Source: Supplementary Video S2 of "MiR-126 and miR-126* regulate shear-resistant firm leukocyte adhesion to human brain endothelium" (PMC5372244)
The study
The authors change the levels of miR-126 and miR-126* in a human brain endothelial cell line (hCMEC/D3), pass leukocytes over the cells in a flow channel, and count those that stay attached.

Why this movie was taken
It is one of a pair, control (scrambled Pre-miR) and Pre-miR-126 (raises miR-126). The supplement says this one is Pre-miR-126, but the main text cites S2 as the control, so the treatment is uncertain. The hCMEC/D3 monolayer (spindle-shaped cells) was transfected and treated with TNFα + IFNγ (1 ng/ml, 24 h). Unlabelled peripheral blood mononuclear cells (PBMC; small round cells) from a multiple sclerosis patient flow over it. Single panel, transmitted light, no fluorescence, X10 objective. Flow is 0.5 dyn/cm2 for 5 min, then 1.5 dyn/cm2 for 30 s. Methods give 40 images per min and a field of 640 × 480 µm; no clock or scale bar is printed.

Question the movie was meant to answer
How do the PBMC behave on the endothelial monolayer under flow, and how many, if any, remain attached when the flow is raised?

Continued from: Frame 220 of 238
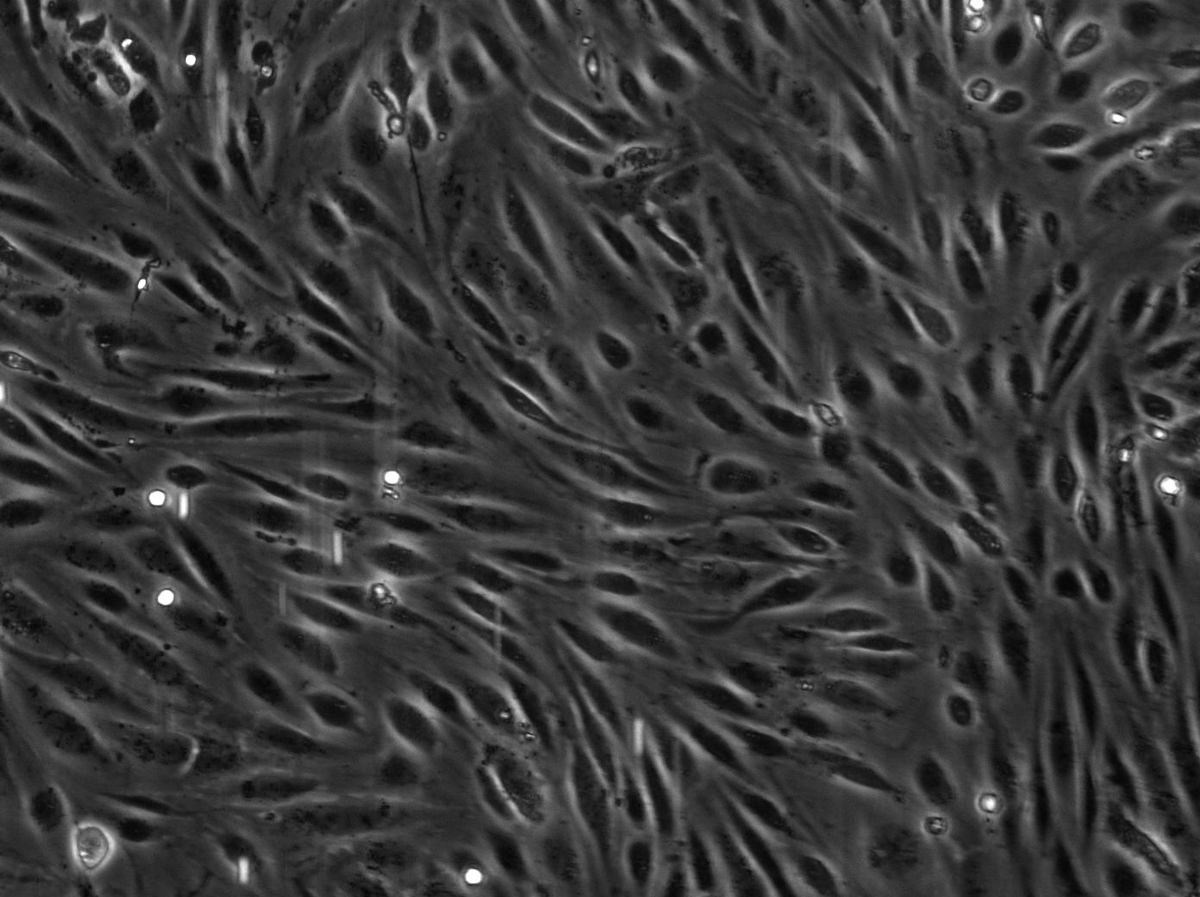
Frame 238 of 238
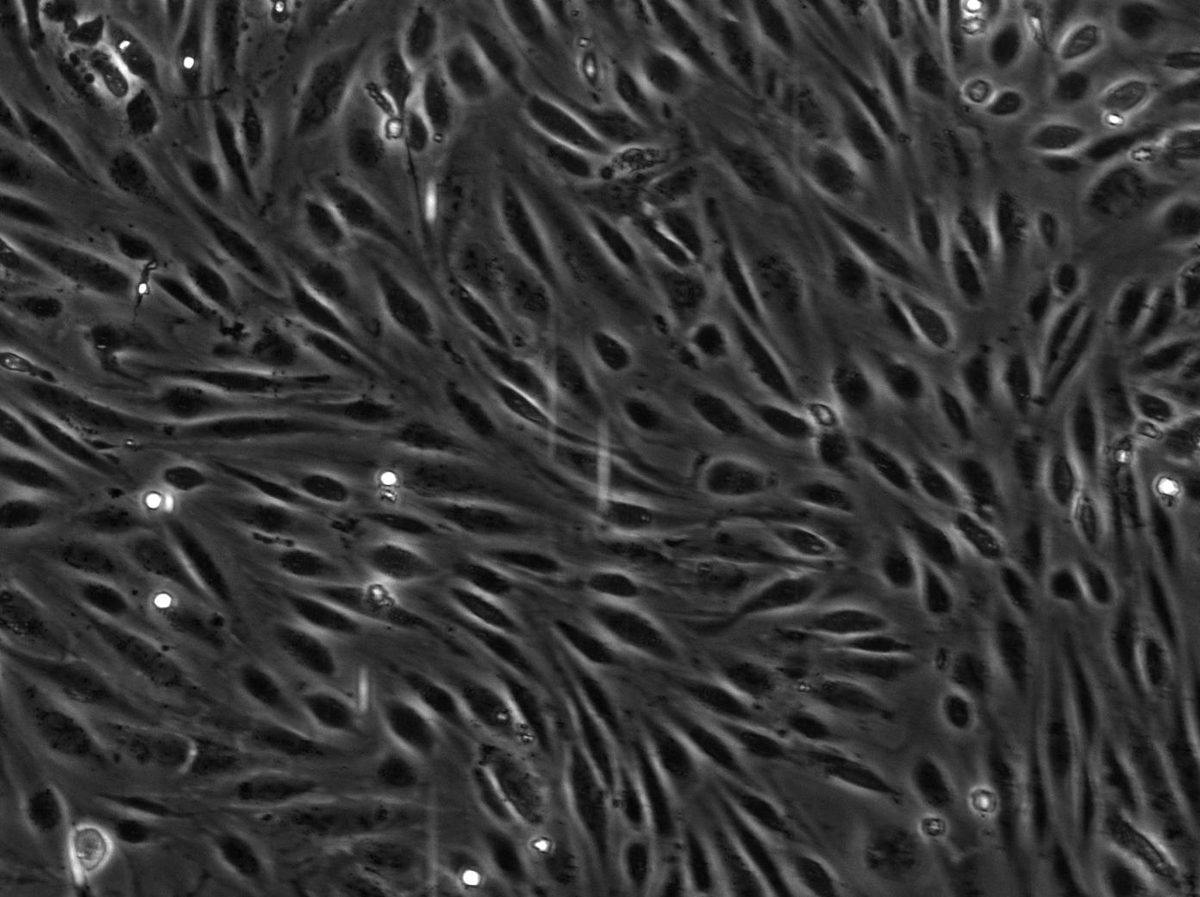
The endothelium ends the movie holding about thirteen PBMC, nine bright and four dimmed, with none of its established captures seen to leave over these last 18 images. The left-hand pair, lower-edge, upper-right and larger right-hand cells and the one beside the baseline body stay bright, and the newer upper-left cell has now stayed long enough to call arrest. Another PBMC stopped beside the lower-edge cell about 9 s ago by the stated rate and has slid about 4 µm downstream since. The lower-right cell, one of the earliest captures, keeps only a small dim core, about a third of its first area, but its outline has not widened and I see no crossing, so flattening is not shown.

At the upper left, a body present since the start pulls away with its dark process, about 35 µm upstream. It moves too far in a few images for PBMC crawling, so recoil of a dying endothelial cell's process is likelier, and I do not count it.

Only about half as many PBMC pass as earlier, so few new arrests need not mean a less adhesive surface. Marks stay short, so higher shear remains unconfirmed. Multiple integrin bonds probably hold the arrested cells, but their resistance to 1.5 dyn/cm2 is unproven. The sheet otherwise stays closed. This movie alone cannot show whether miR-126 was raised; that requires counts from its pair.

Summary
Inflamed brain endothelium stops leukocytes in steps: weak bonds slow or capture them, then chemokine-activated integrins hold them against flow. That scheme comes from other work; this unlabelled movie shows only its outcome. For the first minute the closed hCMEC/D3 sheet met almost no PBMC. Streaks of passing cells became clear from about 1 min 10 s and frequent by 2.5 min, yet nearly all passed without holding. Near-wall cells could be timed at about 100-190 µm/s, about what unbound cells should do at 0.5 dyn/cm2, so their short marks do not show tethering. Convincing arrests began between about 3 min 20 s and 4 min 10 s (frames 135-168). By frame 179 several PBMC were held among many still passing, and more settled until the end, while the supply of passing cells fell by about half. Some candidates really stopped but let go within one or two images, whereas most cells that held for 10 s or more stayed. Probably the first bonds often fail, and survivors recruit more integrins. The endothelium opened no visible gaps, and no PBMC visibly crossed it.

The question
The movie answers partly. Most PBMC pass over the endothelium; a minority stop abruptly and stay, with slips of 1-6 µm and no visible long roll (frames 145-190). At the end about thirteen are held, nine bright and four dimmed in place (frame 238; frame 1 gives the baseline). How many survive raised flow is not answered. The stated rate puts the rise near frame 201, but marks never lengthen. From about frame 180, in both movies of the pair, cells move roughly twice as far between images, so the images are probably further apart and later times are nominal. If the 5 min was counted from the arrival of PBMC, as in a related protocol [PMC3560242], the rise could fall at or beyond the end.

The pair movie ends with about 100 held PBMC. It also has about three times as many passing marks, so capture per passing mark is roughly 2.5 times lower here. This fits the supplement's label of Pre-miR-126, since miR-126 targets VCAM-1 [PMC6707088], but one field each, unequal supply and clustering in the pair movie leave the treatment unproven.

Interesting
1. Four captured PBMC lose brightness without leaving: the lower-right cell, the one beside the thin endothelial process, the lower of the upper-edge pair and the upper right-hand cell. Neighbours stay bright, so focus is not the cause. In other brain endothelium, phase-bright T cells crawl on top and phase-dark ones beneath [PMC3560242], so early crossing is possible; but the lower-right cell's outline does not widen, and death is also possible. The dimming is fairly sure, its cause unknown. Test: longer imaging with a viability dye and confocal sections.

2. PBMC often stop in line with the flow. The upper-edge pair and the right-hand pair each appeared within one image, which favours arrival as a group; one PBMC slid past a held cell and two touched another for a single image, which favours catching. Rows of held cells along the flow are much longer in the pair movie. Held leukocytes may catch others, perhaps through L-selectin and PSGL-1. Moderately sure of the pattern. Test: block L-selectin or PSGL-1, and filter out clumps.

3. Arrest came without a visible long roll, and held cells did not visibly crawl. One cell slid about 6 µm before stopping, and another stopped, crept about 40 µm and ran off. T cells on brain endothelium are known to start by either capture or rolling [PMC3560242]. α4β1-VCAM-1 could stop cells directly, but the image spacing may miss short rolls. Low confidence in mechanism. Test: faster imaging with α4, LFA-1 or selectin blocked.

